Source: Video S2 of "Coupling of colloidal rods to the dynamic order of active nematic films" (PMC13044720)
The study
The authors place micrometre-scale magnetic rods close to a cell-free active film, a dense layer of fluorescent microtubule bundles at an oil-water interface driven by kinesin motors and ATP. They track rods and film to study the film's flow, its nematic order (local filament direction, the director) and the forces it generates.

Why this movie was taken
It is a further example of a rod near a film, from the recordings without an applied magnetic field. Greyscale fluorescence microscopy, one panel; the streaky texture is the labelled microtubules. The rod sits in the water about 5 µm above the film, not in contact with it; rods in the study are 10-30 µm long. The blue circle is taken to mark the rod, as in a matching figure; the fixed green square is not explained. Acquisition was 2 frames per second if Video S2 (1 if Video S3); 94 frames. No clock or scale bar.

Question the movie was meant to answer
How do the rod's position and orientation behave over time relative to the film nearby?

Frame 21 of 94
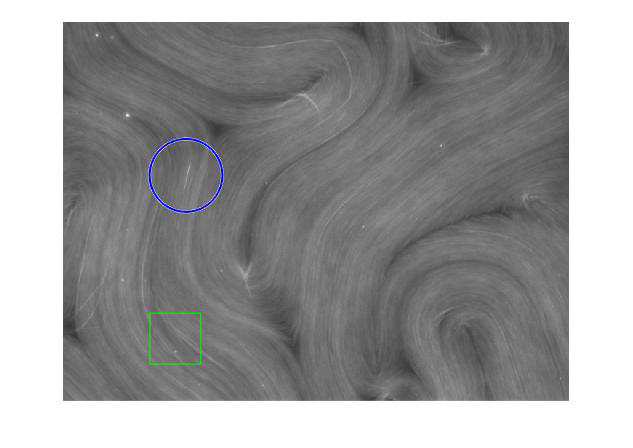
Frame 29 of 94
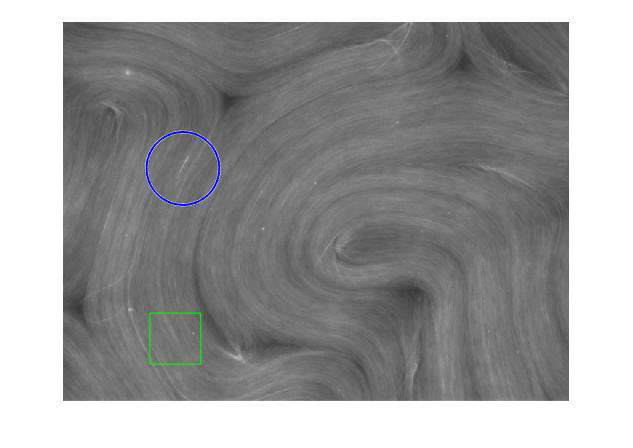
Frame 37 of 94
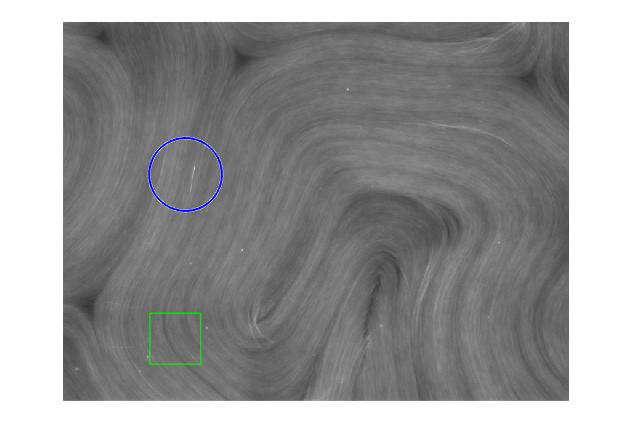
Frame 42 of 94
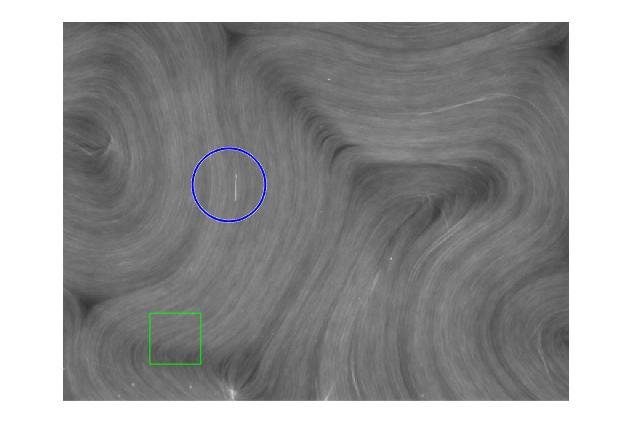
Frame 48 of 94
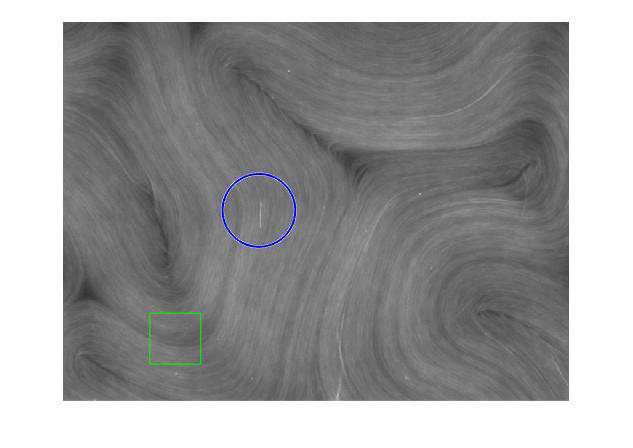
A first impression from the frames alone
The rod turns against the local rotation of the film, together with the bundles beneath it. Seen and measured in the notes: the film near the rod rotates clockwise by roughly 30°, yet rod and bundles turn about 25° anticlockwise. Established: a slender body responds to strain as well as vorticity, so it can turn against the vorticity when the stretching axis lies on the other side of it. Inference: the episode excludes simple spinning by vorticity, and it suggests that microtubules and rod respond to the same gradient like nearly ideal slender bodies. If so, their close match needs no elastic or steric torque. A nematic torque would look the same while the rod starts aligned.

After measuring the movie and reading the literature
Rod turns against local spin, following film shear
In one episode of about ten seconds, a tiny rod above a flowing film of microtubules turned anticlockwise while the film's average local spin was clockwise, and the film's measured shear and stretching account for most of that turn, as expected for a thin passive rod.

First, what is missing. No other movie gave a usable repeat (0 of 5), and the test that would separate flow torque from nematic torque, a rod held off the bundles with the flow measured, was not run. What follows is one episode of one rod.

A magnetic rod floats a few micrometres above a film of microtubule bundles that flows under its own motors. From frame 29 to 42 the rod turned 28° anticlockwise and the bundles 24-26°, while the film's mean local rotation summed to 28-43° clockwise by affine registration at two window sizes and by block matching. Synthetic images with known gradients were recovered closely. One correction: the opposition lasts from frame 30 to about 39, then the local rotation changes sign.

The likely reason is ordinary. Bundles slide past their neighbours, so flow along them changes strongly across them. Such shear counts as vorticity but does not turn a line lying along the flow. The weaker transverse gradient does, and it was anticlockwise. Along the observed path it gives 20-22° of the 28°. Forward integration gives 25-27°, but with errors up to 7° on the way, and it is helped by extension, which pulls different starting angles together.

Across this movie the slender-body equation beats spinning in 66 or 72 of 81 overlapping windows, though only 5 of 7 independent ones. Against it, at frames 85-89 the rod turned 7° anticlockwise while the equation gave 0° or -6°. Away from the rod, the bundles oppose vorticity at 21 of 215 fast-turning points and the slender-body rate at 2 of 244, but that agreement is partly circular, since registering streaks measures their turning.

So the reader was right that spinning alone is excluded here, and strain plus vorticity is the best account. The further step, that no elastic or steric torque is needed, is untested: the rod stays within about 5° of the bundles, and part of its turn is unexplained.

The source paper already attributes alignment to extension, shear and rotation and tests ten misaligned rods, with wide scatter (Fig. 8). It shows no turn against vorticity in the text or in Figs 2-4 and 6-8. A data-driven study of such films found a flow-alignment coefficient near one and no elastic term. What remains new is a single clear instance of known behaviour.

The movie is very probably Video S1 at 1 frame per second: Fig. 2 matches frames 57, 63, 69 and 75. The episode then lasts about ten seconds.

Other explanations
1. Tracking or overlay artefact (about 2%). Against: masks, six synthetic controls, two flow methods agree.
2. True vorticity under the rod anticlockwise, hidden by poor resolution (about 3%). Against: all three estimates clockwise through frame 39, and the smaller affine window is more clockwise overall. Limit: pixels under the circle and rod are hidden.
3. Coupling to the director beyond the measured gradient (elastic, steric, or through the thin layer of unadsorbed microtubules the paper mentions) as main cause (about 10%; a minor share cannot be excluded). For: rod stays within about 5° of the director; 6-7° unexplained; at frames 85-89 the rod turns more than the measured gradient predicts. Against: gradient alone gives most of the turn; the paper sees no director distortion by misaligned rods.
4. Spinning with vorticity alone: excluded for this episode, wrong sign by all flow estimates.
Remaining 5%: other or mixed.

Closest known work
Nearest opened: PMC13044720 (source, opened). Same: system, torque mechanism, parallel shear. Differs: tests ten misaligned rods relative to the director; does not report a turn against vorticity.
PMC10321743 (Golden et al. 2023, passages opened). Same: for kinesin-microtubule films the director equation has flow-alignment coefficient very close to one, 'as expected for thin filaments', with no elastic term. Differs: no external rod; no counter-vorticity turn in the passages read.
PMC10933839 (listed, not opened): abstract says motor crosslinking augments elasticity.
Established theory: in Jeffery's equation strain can outweigh vorticity. Searches found no dedicated report in this library.
What is left as new: one resolved episode in an undisturbed rod.

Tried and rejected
Speck tracers: 6 matches, wrong-sign slender-body estimate, interval too wide. Repeat in s005: stage jump, then contrast too low. Frames 85-89 as a second example: the rod opposes vorticity but the model gives +0.3° or -6.0° against +6.9°, so it counts against. Gradients from 53 wrong times: none ended within 5° of the rod, but those gradients belong to other director angles, so this null is too easy. Virtual releases are calculations only; no rod was released here.

